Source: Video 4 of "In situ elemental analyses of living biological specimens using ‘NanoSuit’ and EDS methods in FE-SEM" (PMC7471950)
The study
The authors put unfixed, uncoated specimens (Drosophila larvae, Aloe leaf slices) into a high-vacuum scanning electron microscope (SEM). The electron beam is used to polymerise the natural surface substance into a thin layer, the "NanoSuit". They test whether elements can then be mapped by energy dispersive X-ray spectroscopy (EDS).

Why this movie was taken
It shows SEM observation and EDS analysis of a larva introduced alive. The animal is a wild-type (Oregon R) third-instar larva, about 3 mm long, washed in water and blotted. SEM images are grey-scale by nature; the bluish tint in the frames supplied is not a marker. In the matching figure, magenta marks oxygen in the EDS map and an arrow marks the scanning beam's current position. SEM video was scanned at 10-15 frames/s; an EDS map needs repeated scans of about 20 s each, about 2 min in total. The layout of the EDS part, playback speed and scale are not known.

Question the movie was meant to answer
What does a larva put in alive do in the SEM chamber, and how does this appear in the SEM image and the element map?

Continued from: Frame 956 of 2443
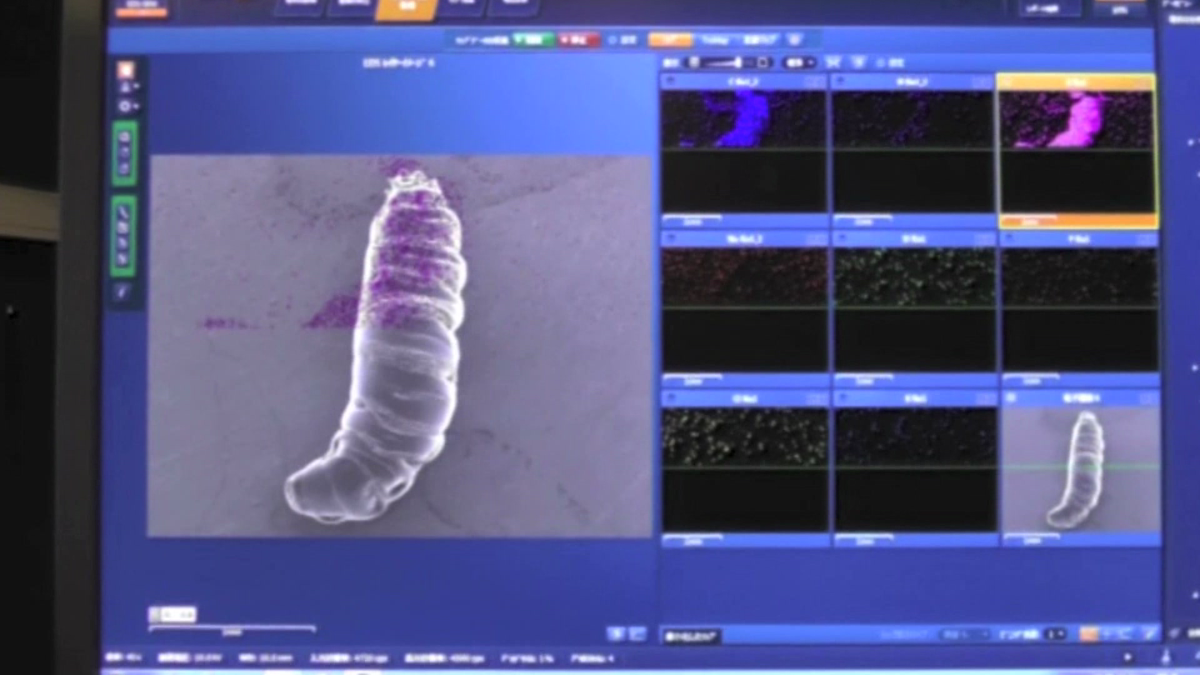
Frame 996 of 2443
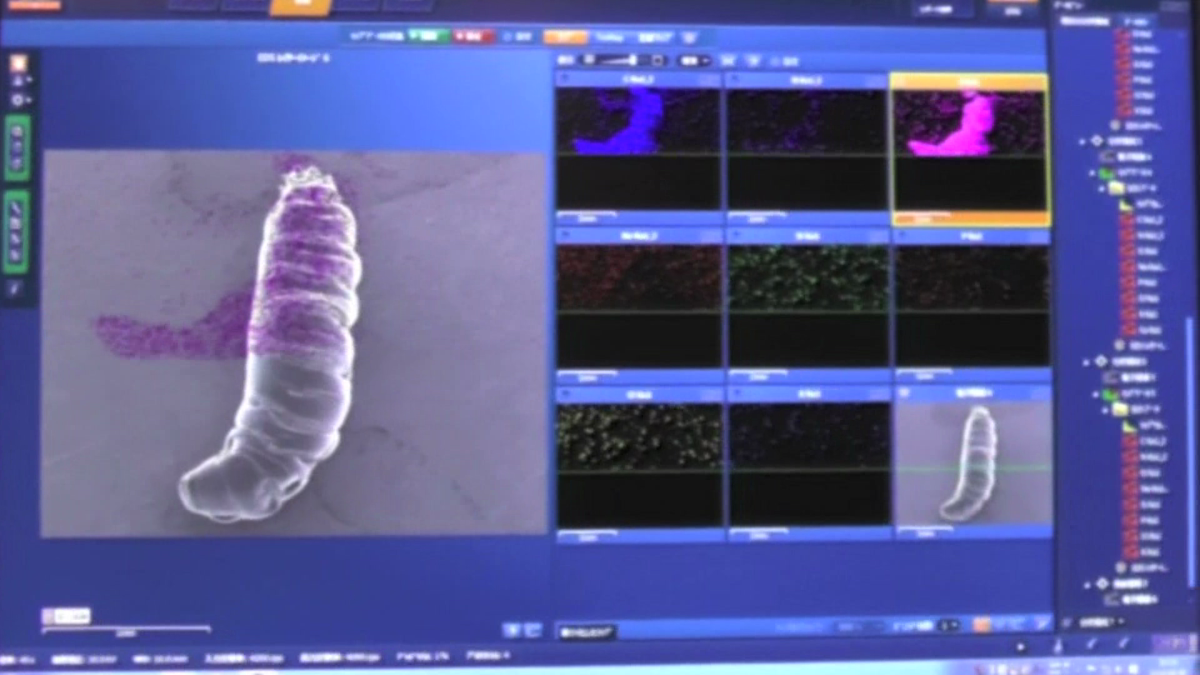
The larva's presumed head end now lies stretched out to the side, nearly at right angles to its trunk. The thin streak of oxygen signal seen earlier broadens over successive scan lines and merges with the trunk, making one continuous boot-shaped body, and carbon traces the same shape. This supports reading the streak as the first edge of the displaced head or anterior body, and weakens the alternative of residue on the support.

Sustained shortening of longitudinal muscles on the inner side, with haemolymph pressure keeping the anterior segments extended, could hold such a bend. The lateral part builds up without obvious breaks, so the larva probably held this pose or moved slowly while these lines were recorded. The map grows in jumps because the display updates in strips, not because the body jerks. If the whole anterior body has swung up, oxygen should soon end, leaving the head in the stored image largely unfilled.

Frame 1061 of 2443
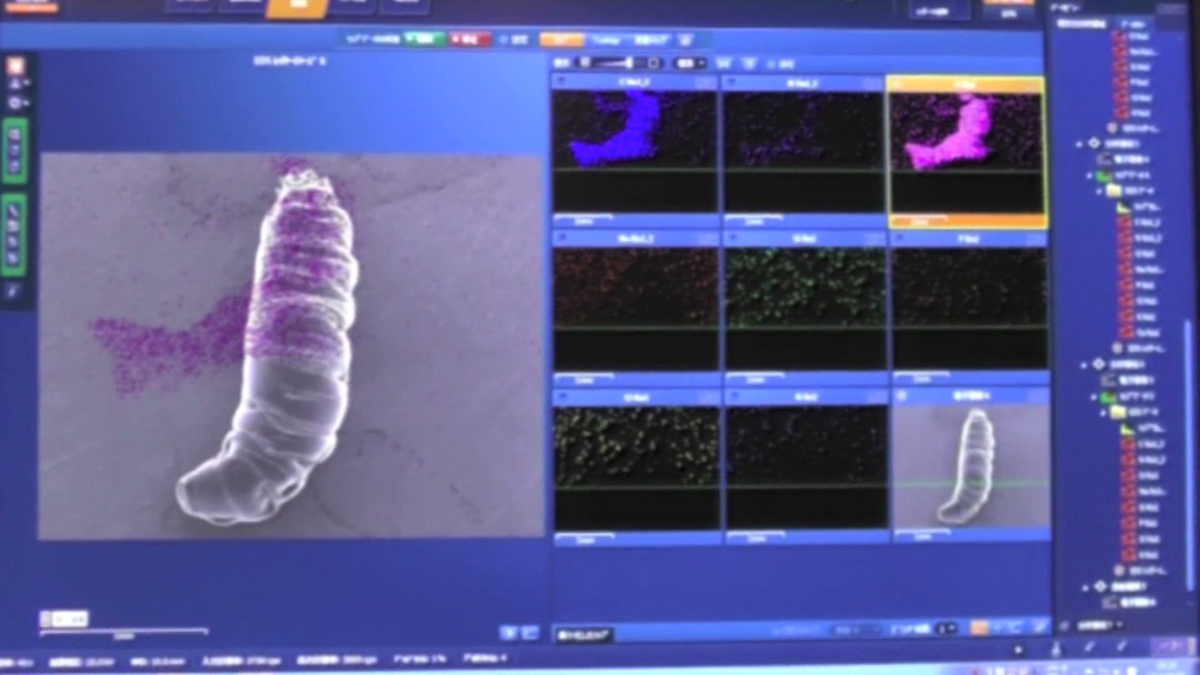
The larva's anterior body still lies off to the side, and its outer end now appears to turn forward, toward where the head lay in the stored image. Oxygen signal stops across the trunk while the scan line moves on. Only the far lateral end keeps filling, first as a broad edge and then as a narrowing lobe, and carbon shows a similar extension. This supports the earlier prediction: the front half of the stored trunk is going unfilled because the body has swung away. The scan has not yet reached the stored head.

The lobe could be a real hook, with longitudinal muscles bending the head back against the main curve. It could equally be the head sweeping along with the scan, so that one tip was recorded in successive positions. The flared, slightly forked end, unlike a tapered head, makes movement during the scan plausible and weakens the idea of a fully held pose. One pass cannot decide between them.

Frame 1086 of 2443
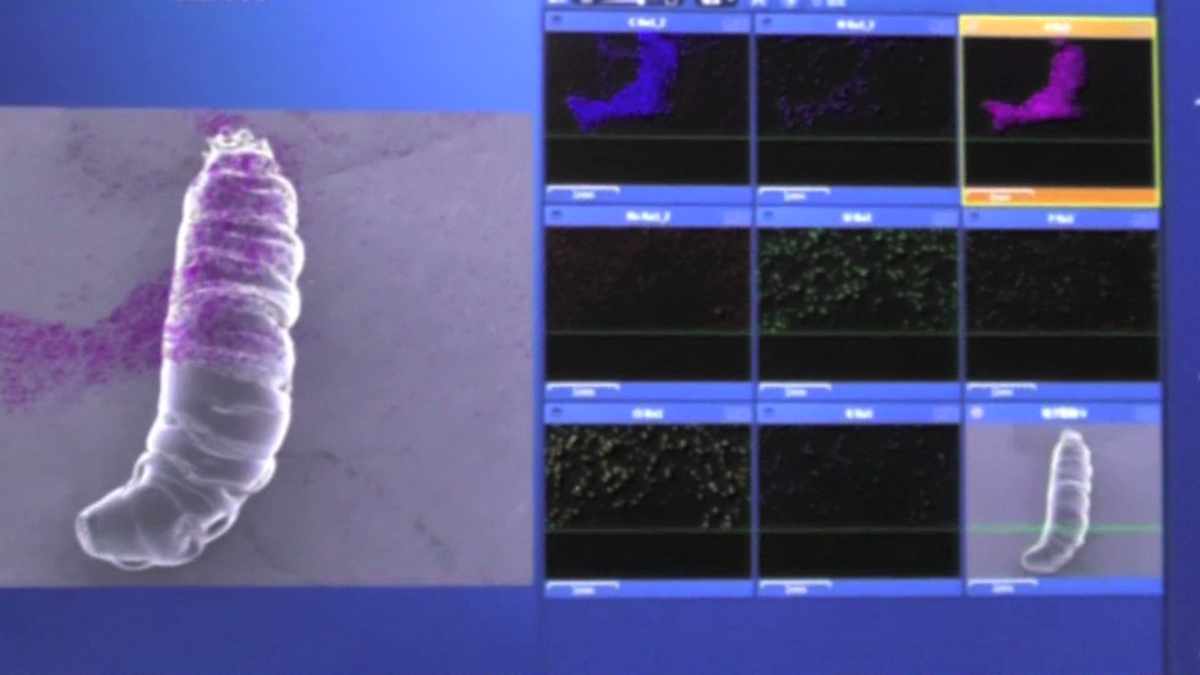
The larva shows no clear new movement here: the part of the map already collected keeps the same rear trunk and the same anterior body swung out to the side. These lines record where the body was when the beam passed, so their constancy does not mean the muscles have stopped. The scan has advanced little, if at all, and no new lobe has been added.

The oxygen panel dims all at once and its scattered background counts vanish while the body shape stays. That is most likely a change in display scaling, since drying or loss of surface film would not alter every recorded line together. With the background suppressed, the flared, forked outer end remains, so it is not an effect of an overbright display; it could still be either a bent head or one recorded in successive positions. Sparse nitrogen counts loosely follow the same lateral curve, as expected from chitin and protein, further supporting displaced body over residue.

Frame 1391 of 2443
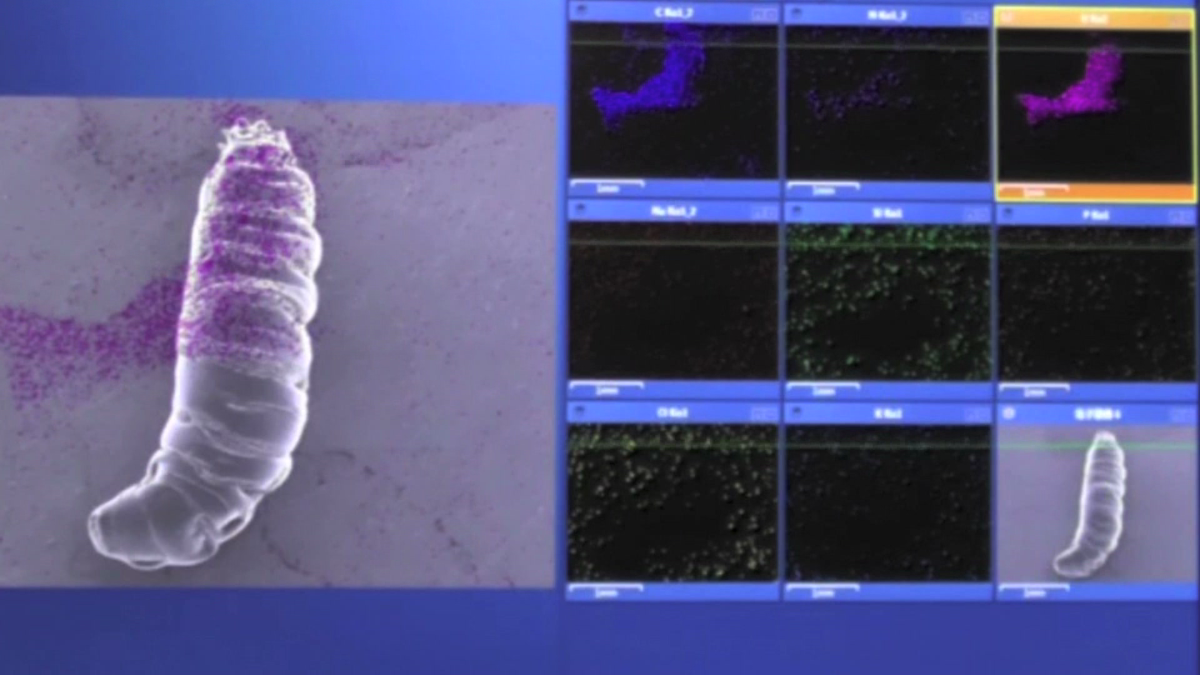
The larva stayed clear of its stored head position for the rest of the first element scan: the lower lines added no oxygen-rich outline, so the front half of the stored trunk and the head remain unfilled. A faint carbon patch far from the body, without a clear oxygen partner, is probably residue on the support. The pass took about 655 frames; if a scan lasts about 20 s, the film runs near real time, at roughly 33 frames per second.

The scan has restarted at the tail, and the larva's tail has probably shifted. Its carbon falls only where the new scan line passes, while the unscanned lateral part keeps full signal, as expected if passes are averaged and the tail has left that place; a general rescaling would have dimmed both. A thin new oxygen streak is appearing beside the opposite flank.

Silicon, chlorine and sodium counts are not raised on the body, but drop beside it, on the side toward the stored head. The raised body probably blocks X-rays on their way to the detector, so low counts there do not mean missing salts.

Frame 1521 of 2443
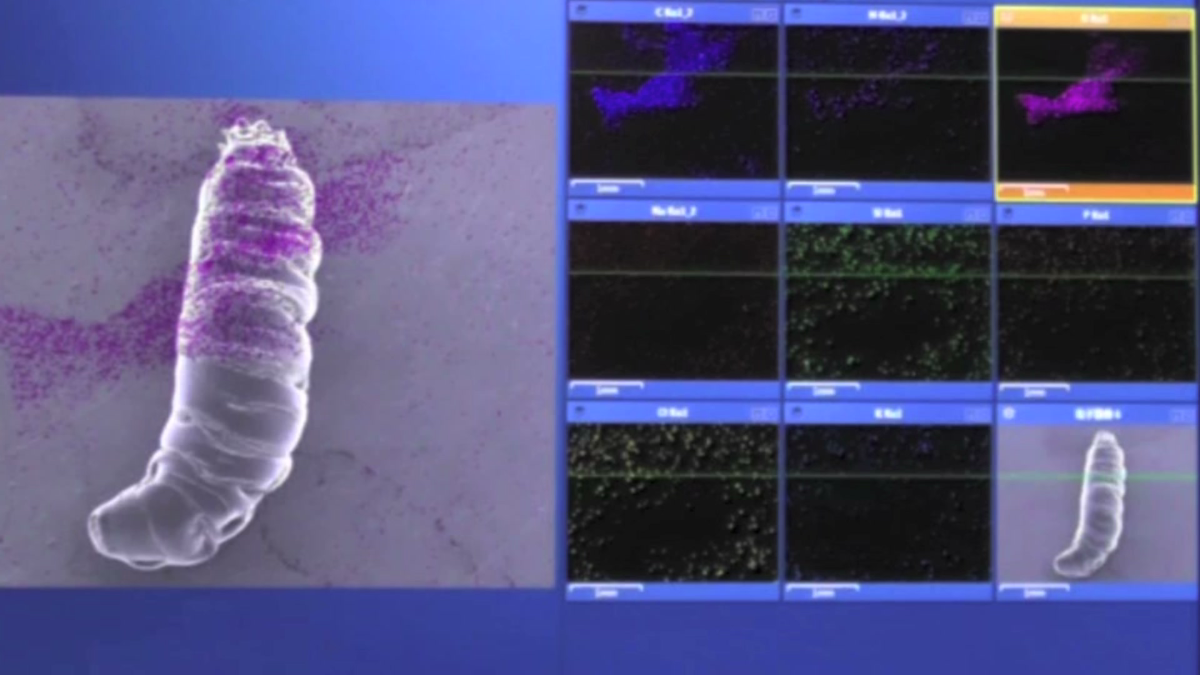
The larva has moved again between passes. In this second scan its oxygen-rich surface appears beyond the flank opposite the first bend. A thin streak, already faintly present in the previous frame, broadens line by line and slants in to meet the rear trunk, and carbon gains a similar extension. A living, turgid body repositioned by its muscles is the likeliest cause, although passive pivoting on a poor grip could contribute.

Above the scan line, the old tail and rear trunk have faded relative to the lateral arm, which has not been rescanned. If the display averages passes, places the body has left would lose signal this way. That strengthens the earlier guess that the tail shifted, though an anterior end swung across could also make the new limb. Where the limb crosses the trunk, oxygen brightens, probably because both passes found the body there. The doubled shape is therefore two postures of one animal, not a branched body or spilled fluid.

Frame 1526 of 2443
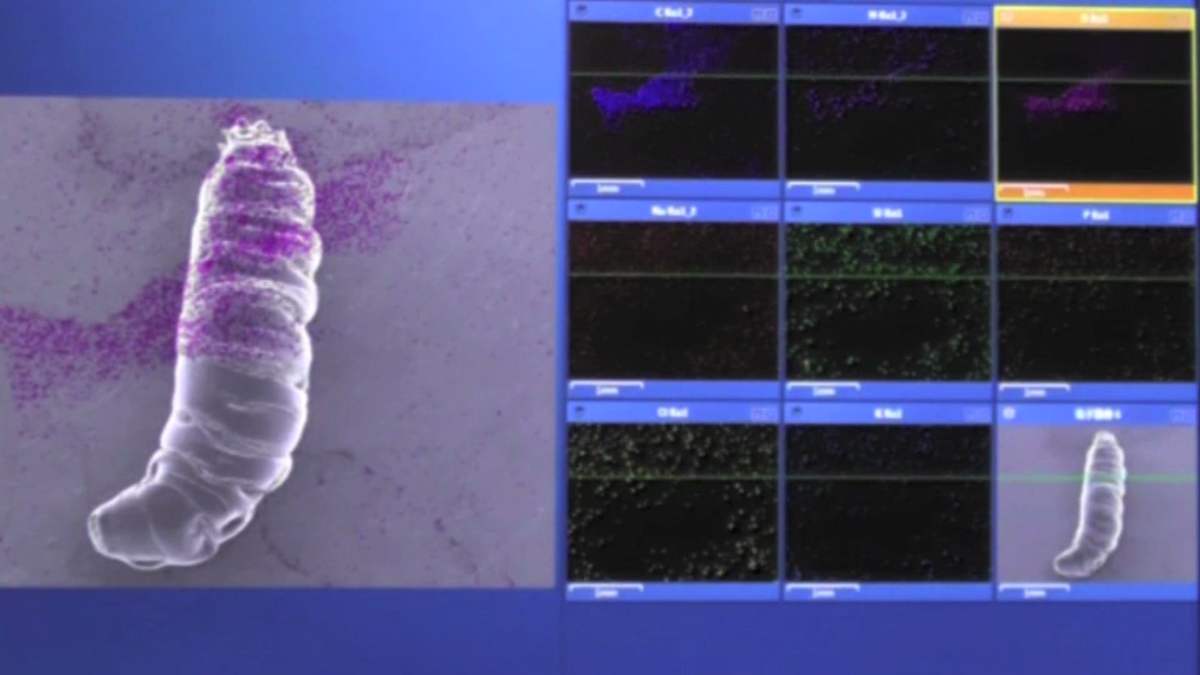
The larva shows no new movement here: the scan line barely advances, and both recorded postures, the earlier sideways bend and the new limb on the opposite flank, keep their shape and position in the oxygen overlay on the stored image.

In its own panel, the oxygen signal dims within a few frames, including along the lateral arm that the second pass has not yet reached. Drying, damage to the surface film or a fresh contraction could not alter lines the beam is not revisiting, so this is display rescaling, as in the first pass. Carbon changes at the same time everywhere: strongly across the old trunk and the new limb, and less across the unscanned arm, so this too is rescaling. The earlier carbon loss is different, because it followed the scan line and left the arm untouched. It still suggests that the tail had left its first position, and the displaced limb agrees.

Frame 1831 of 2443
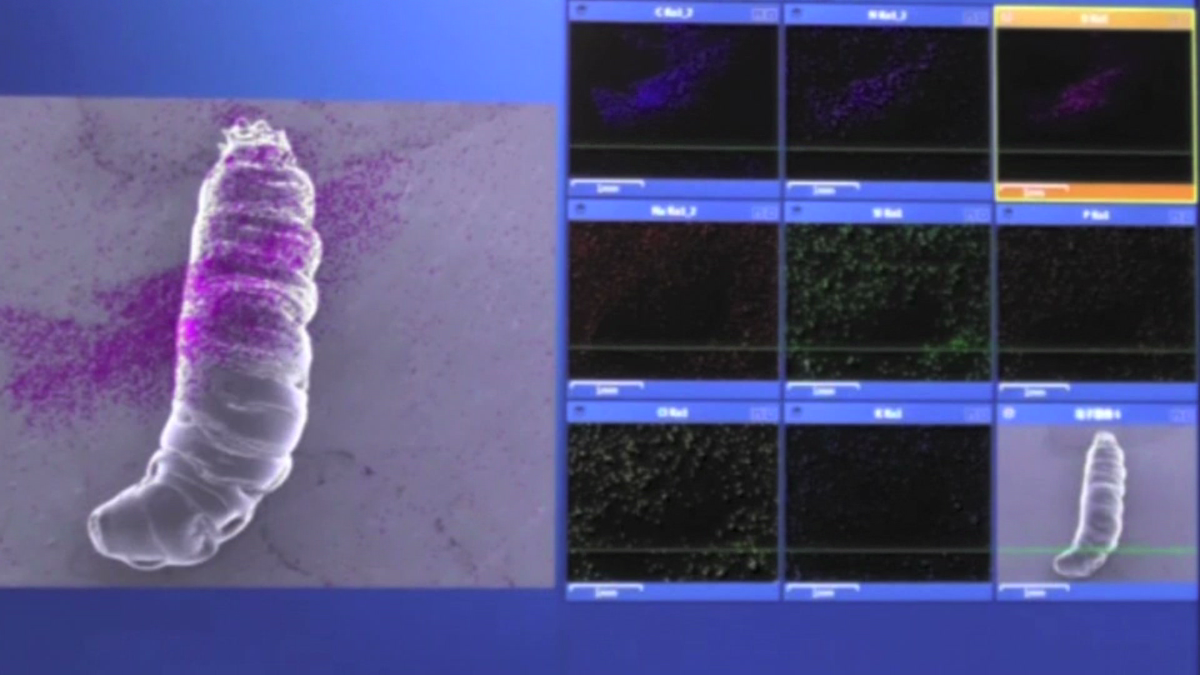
The larva now appears to lie obliquely across its original position, rather than sharply bent as in the first pass. As the second scan moves down, the limb beyond one flank continues through the rear trunk and slants into the earlier lateral arm. Oxygen, carbon and, now more clearly, nitrogen trace this one diagonal band, roughly a body length long, with the rear end about 0.4 mm to the side of its first position. This favours the tail having shifted while the body straightened, and makes an anterior end swung across less likely. When the scan line crosses the old lateral arm, that arm also loses carbon signal except where the new band overlaps it, so the front of the body has moved too.

Relaxation of the muscles that held the bend, with haemolymph pressure re-extending the trunk, could produce this change; active shortening on the opposite side, or pivoting on a poor grip, could contribute. The band builds without clear steps, so movement during these lines was probably slow. Oxygen is densest near the trunk crossing, where the two postures overlap. The lower lines again leave the stored head unfilled, so the animal had not returned there.

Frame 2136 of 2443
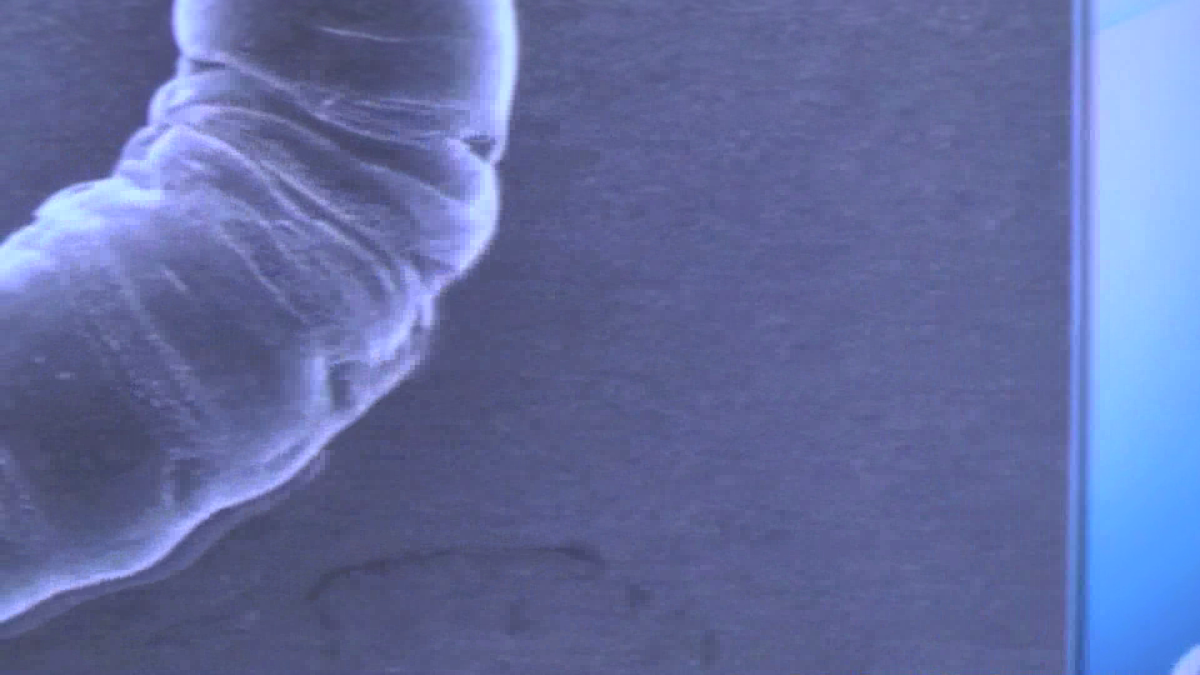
The larva seems to have kept to its oblique position, or returned to it, through scanning that is partly not shown. The second pass ends without filling the stored head. The film then cuts: the scan line, just restarted at the tail, is suddenly midway down, and oxygen is much denser along the same diagonal band, on both flanks and across the rear trunk. At the scan's pace at least 270 frames are missing, and possibly several whole passes. Carbon strengthens along the same line, and the first sideways arm is now a minor part of the sum. The body therefore probably lay near this line for most of the hidden time; brief movements would be lost in the summing.

The SEM picture returns after the camera leaves the map screen. The larva's segments are rounded and taut, with crowded creases crossing the whole trunk at a bend, consistent with retained haemolymph and shortened longitudinal muscles. If this view is live, the surface film has survived mapping and the animal can still hold a bend; its movement cannot yet be judged.

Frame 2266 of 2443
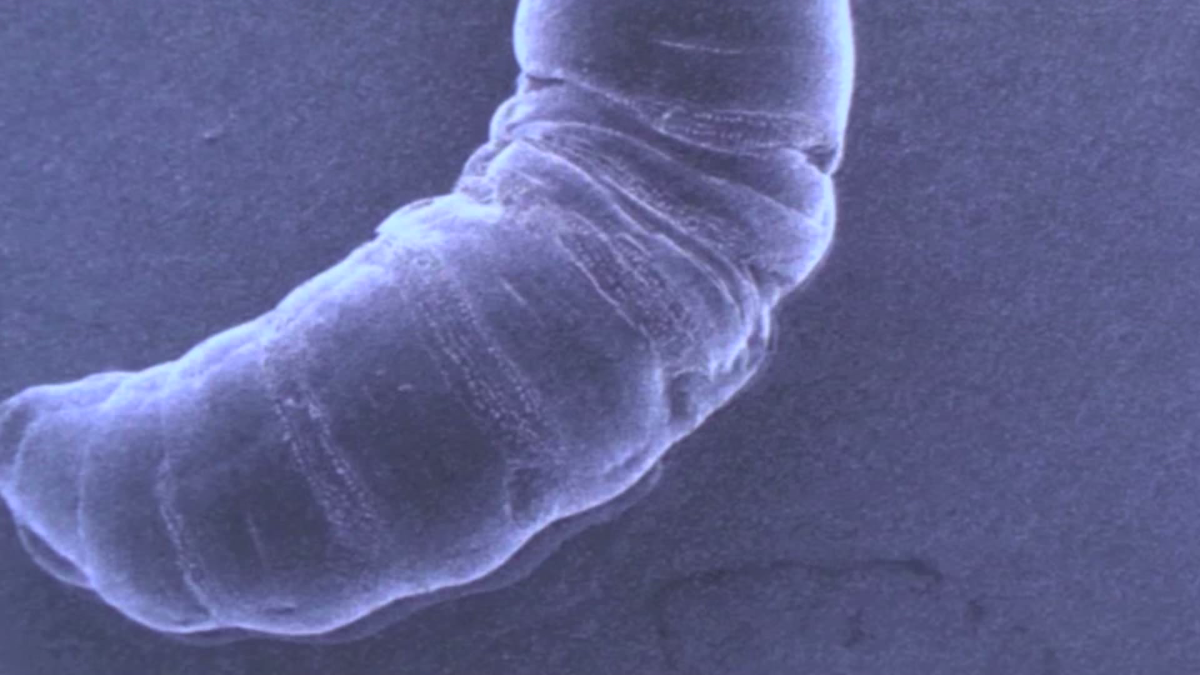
The larva's stillness here says nothing about its muscles, because the SEM picture is being held. In the first SEM clip the fine noise on the bare support changed at least every ten frames as the beam rescanned; here that noise, the folds and the tapered end stay identical while the camera recentres. The SEM monitor was probably left with an old image while the element analysis steered the beam, so even the age of this posture is unknown.

The preserved posture is still informative. The creases run obliquely across the whole trunk and bunch at the outer flank too, so muscles on both sides have probably shortened at the bend, while segments toward the presumed head stay smooth and distended by haemolymph. As the picture sharpens, paired rows of fine points resolve at the segment boundaries. They are probably denticle belts, the traction structures, which would mean that the ventral side is in view. No tear or flattening is visible across the folds.

